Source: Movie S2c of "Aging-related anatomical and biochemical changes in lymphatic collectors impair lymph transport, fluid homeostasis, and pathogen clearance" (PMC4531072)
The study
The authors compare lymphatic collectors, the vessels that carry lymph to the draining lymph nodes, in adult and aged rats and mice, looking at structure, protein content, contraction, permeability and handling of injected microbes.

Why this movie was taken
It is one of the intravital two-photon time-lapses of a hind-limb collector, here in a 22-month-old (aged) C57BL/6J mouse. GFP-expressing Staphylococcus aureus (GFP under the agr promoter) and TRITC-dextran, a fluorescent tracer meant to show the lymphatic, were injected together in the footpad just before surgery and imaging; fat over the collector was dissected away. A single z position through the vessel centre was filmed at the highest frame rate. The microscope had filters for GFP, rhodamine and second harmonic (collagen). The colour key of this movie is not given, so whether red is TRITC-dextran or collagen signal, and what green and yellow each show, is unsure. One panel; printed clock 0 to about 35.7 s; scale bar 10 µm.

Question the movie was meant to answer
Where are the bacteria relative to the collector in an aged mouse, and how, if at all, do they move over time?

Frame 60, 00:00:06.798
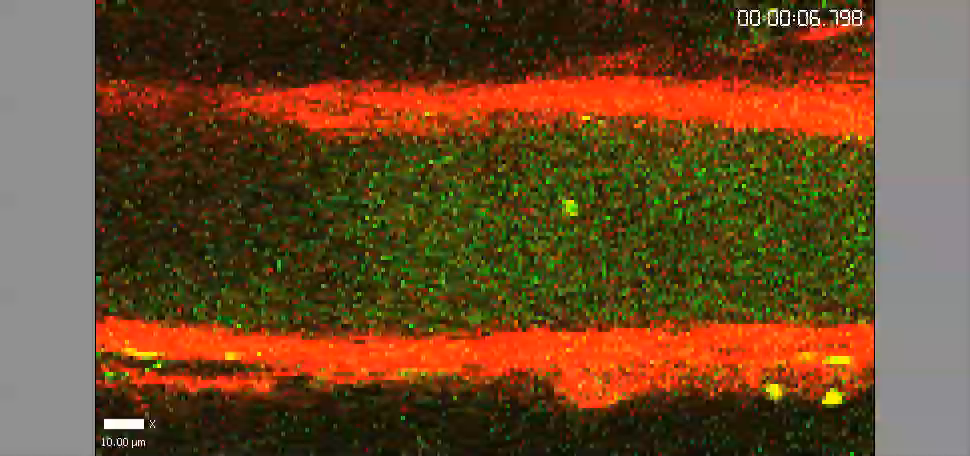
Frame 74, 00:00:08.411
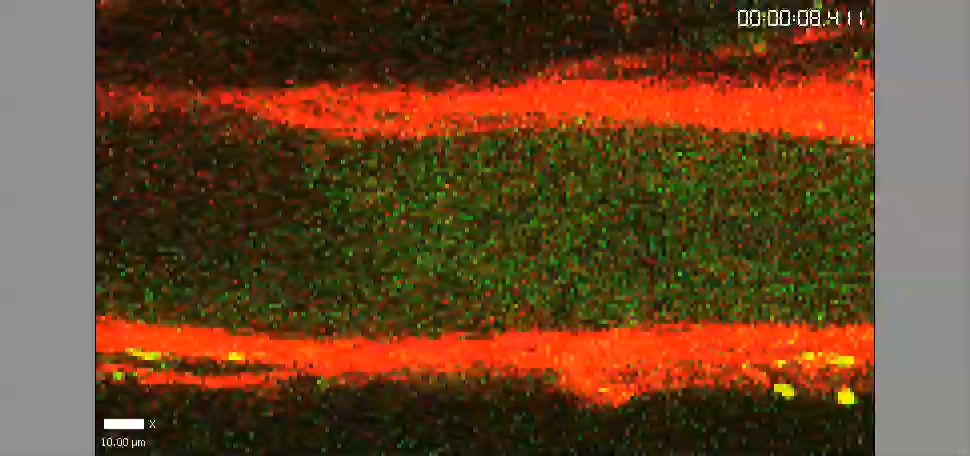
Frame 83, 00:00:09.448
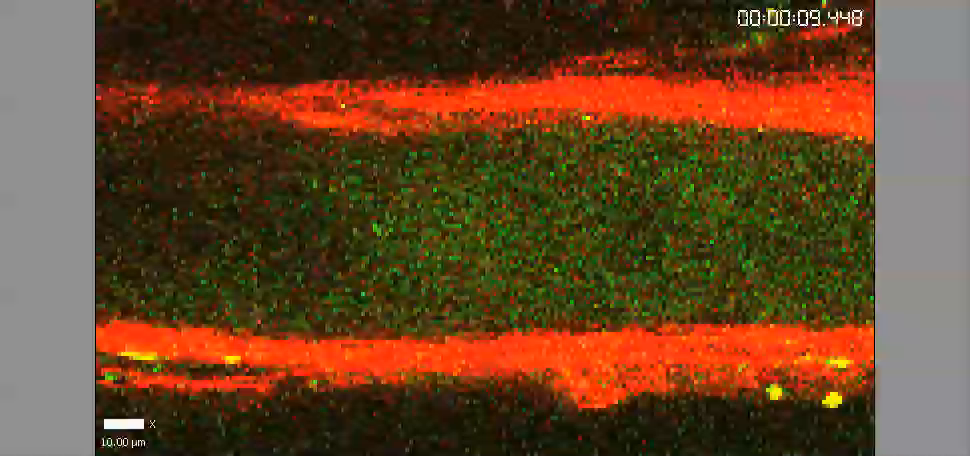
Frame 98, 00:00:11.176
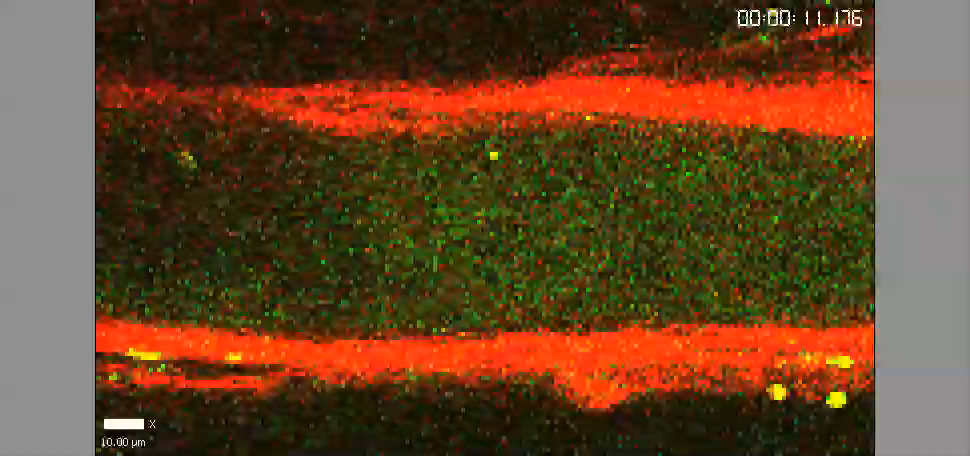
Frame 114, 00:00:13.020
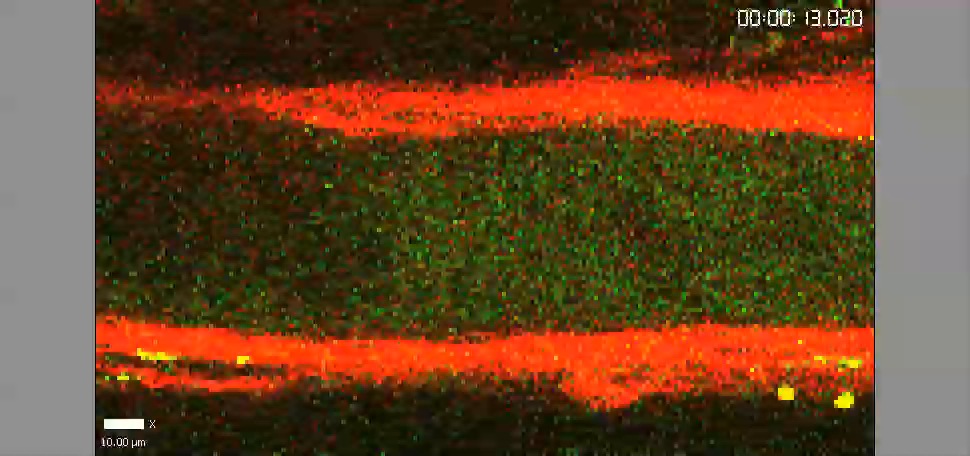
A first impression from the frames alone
A speck first seen on the luminal face ends up inside the wall signal. Seen: a two-channel speck sits in the grainy inner fringe of this wall at about 6.8-11 s. From about 18 to 31 s it appears embedded, with strong wall signal on its luminal side, and it shifts with the wall at each jerk. This is the nearest the movie comes to a luminal-face object becoming a wall object, and the notes record it only in passing. Inference: most likely the optical plane drifted, so more of the wall was sampled around a fixed speck. Endothelial uptake or passage into the wall is the biologically important alternative. Late frames also show a speck close to the face slightly further downstream, so identity through the end is uncertain.

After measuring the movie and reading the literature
A fixed speck only seems to enter wall
In one movie of an old mouse's lymph vessel, one glowing speck that seemed to pass from the inner face into the wall kept nearly the same depth throughout, while brighter wall signal filled in around it, probably because the imaging plane slowly drifted.

Does this aged lymph collector show a bacterium-like speck passing from the inner face into the wall? For the one speck in this one movie, no lateral passage is seen. The cause of the appearance can only be inferred: there is one plane and no z-stack.

The speck is real. It is present in 17 of 17 averages of the still periods between jerks, and in 169 of 246 quiet frames against 15 for a control box on the same wall. It did not first appear at 6.8 s: it is there in the opening frames, dimmer. Nor was it on the luminal face: a dim wall fringe already reached about 3 µm to its luminal side.

What changes is the wall signal around it. The strong-red inner edge near it advances 20 px (5 µm), taking the speck from 4 px outside that edge to 11 px beneath it. This is the burial the first reader saw. The inner edge advances at 14 of 14 positions along the wall, so it is no response local to the speck, while the opposite wall's inner edge stays put.

Entry would need about 15 px of outward movement. Against the outer edge, in the claimed window, the speck moved +0.4, -1.2 or -2.6 px depending on the threshold; artificial specks moved by 0, 8 and 16 px were recovered within 2 px in 6 of 6 trials. Texture registration leaves about 4 px, 1 µm, outward. These residuals run against a perfectly fixed depth, but they are at or under one native pixel, and the outer edge itself bends by up to 11 px elsewhere. The speck brightens to mid-movie and then fades, as an object crossing the focal plane would.

Plane drift is therefore the best cause. One-sided thickening or slow contraction is less likely and would equally leave the speck where it was. Submicron uptake and movement along z are untested, as are motion within the jerks and whether the speck is a bacterium.

In the other aged movie, apparently the same or an adjacent stretch, wall edges are steady and two faint parked specks show no burial. The other two movies were viewed only.

The source paper cites these movies for transit and does not describe this speck. Figs 1d, 5 and S1 hold still images or other preparations. Misleading displacement from axial motion is known in intravital imaging. The first reader's preferred inference is supported; the exciting alternative is not.

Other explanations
1. Entry into endothelium or wall: about 3%. Needs about 15 px of outward movement; measured +0.4 to -2.6 px by outer edge and about -4 px by texture, while an injected 16 px move is plainly recovered. Submicron uptake, or movement along z, is untested.
2. Real one-sided thickening or slow contraction around a fixed speck: about 10%. For: lumen narrows 219 to 195 px, and the wall thickens in both directions downstream. Against: only one wall changes, and the speck itself brightens then fades. The speck would still not have moved inward.
3. Noise or swapped specks: about 2%. One continuous green track in the kymograph; late frames are weaker (26 of 58 detected).
Separate: it may not be a bacterium. Signal in both channels also fits autofluorescent debris or a cell granule.

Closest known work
PMC7187339 (passages opened) is nearest: a review saying that small in-plane or axial disturbances can mislead about genuine displacement of small structures in intravital movies. Same kind of artefact, other tissues; nothing new in kind is left here.
PMC4531072 (opened; source): same movie and general claim of exit from aged collectors; not this speck.
PMC3543396 (listing only): filtering of movement artefacts in two-photon intravital movies.
PMC7498588, PMC8750085 (listings only): bacterial travel in lymphatics.

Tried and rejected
Registration failed on a library argument and a full-resolution version returned nothing; redone at native pixels. A second wall speck near 755,130 and a green spot above the wall were too unstable as references. Brightness inside a box at jerk frames does not show whether the speck moves with the wall there, so the jerk part of the observation is untested. Five literature searches found no report of a bacterium entering a collector wall from the lumen within seconds; not exhaustive.

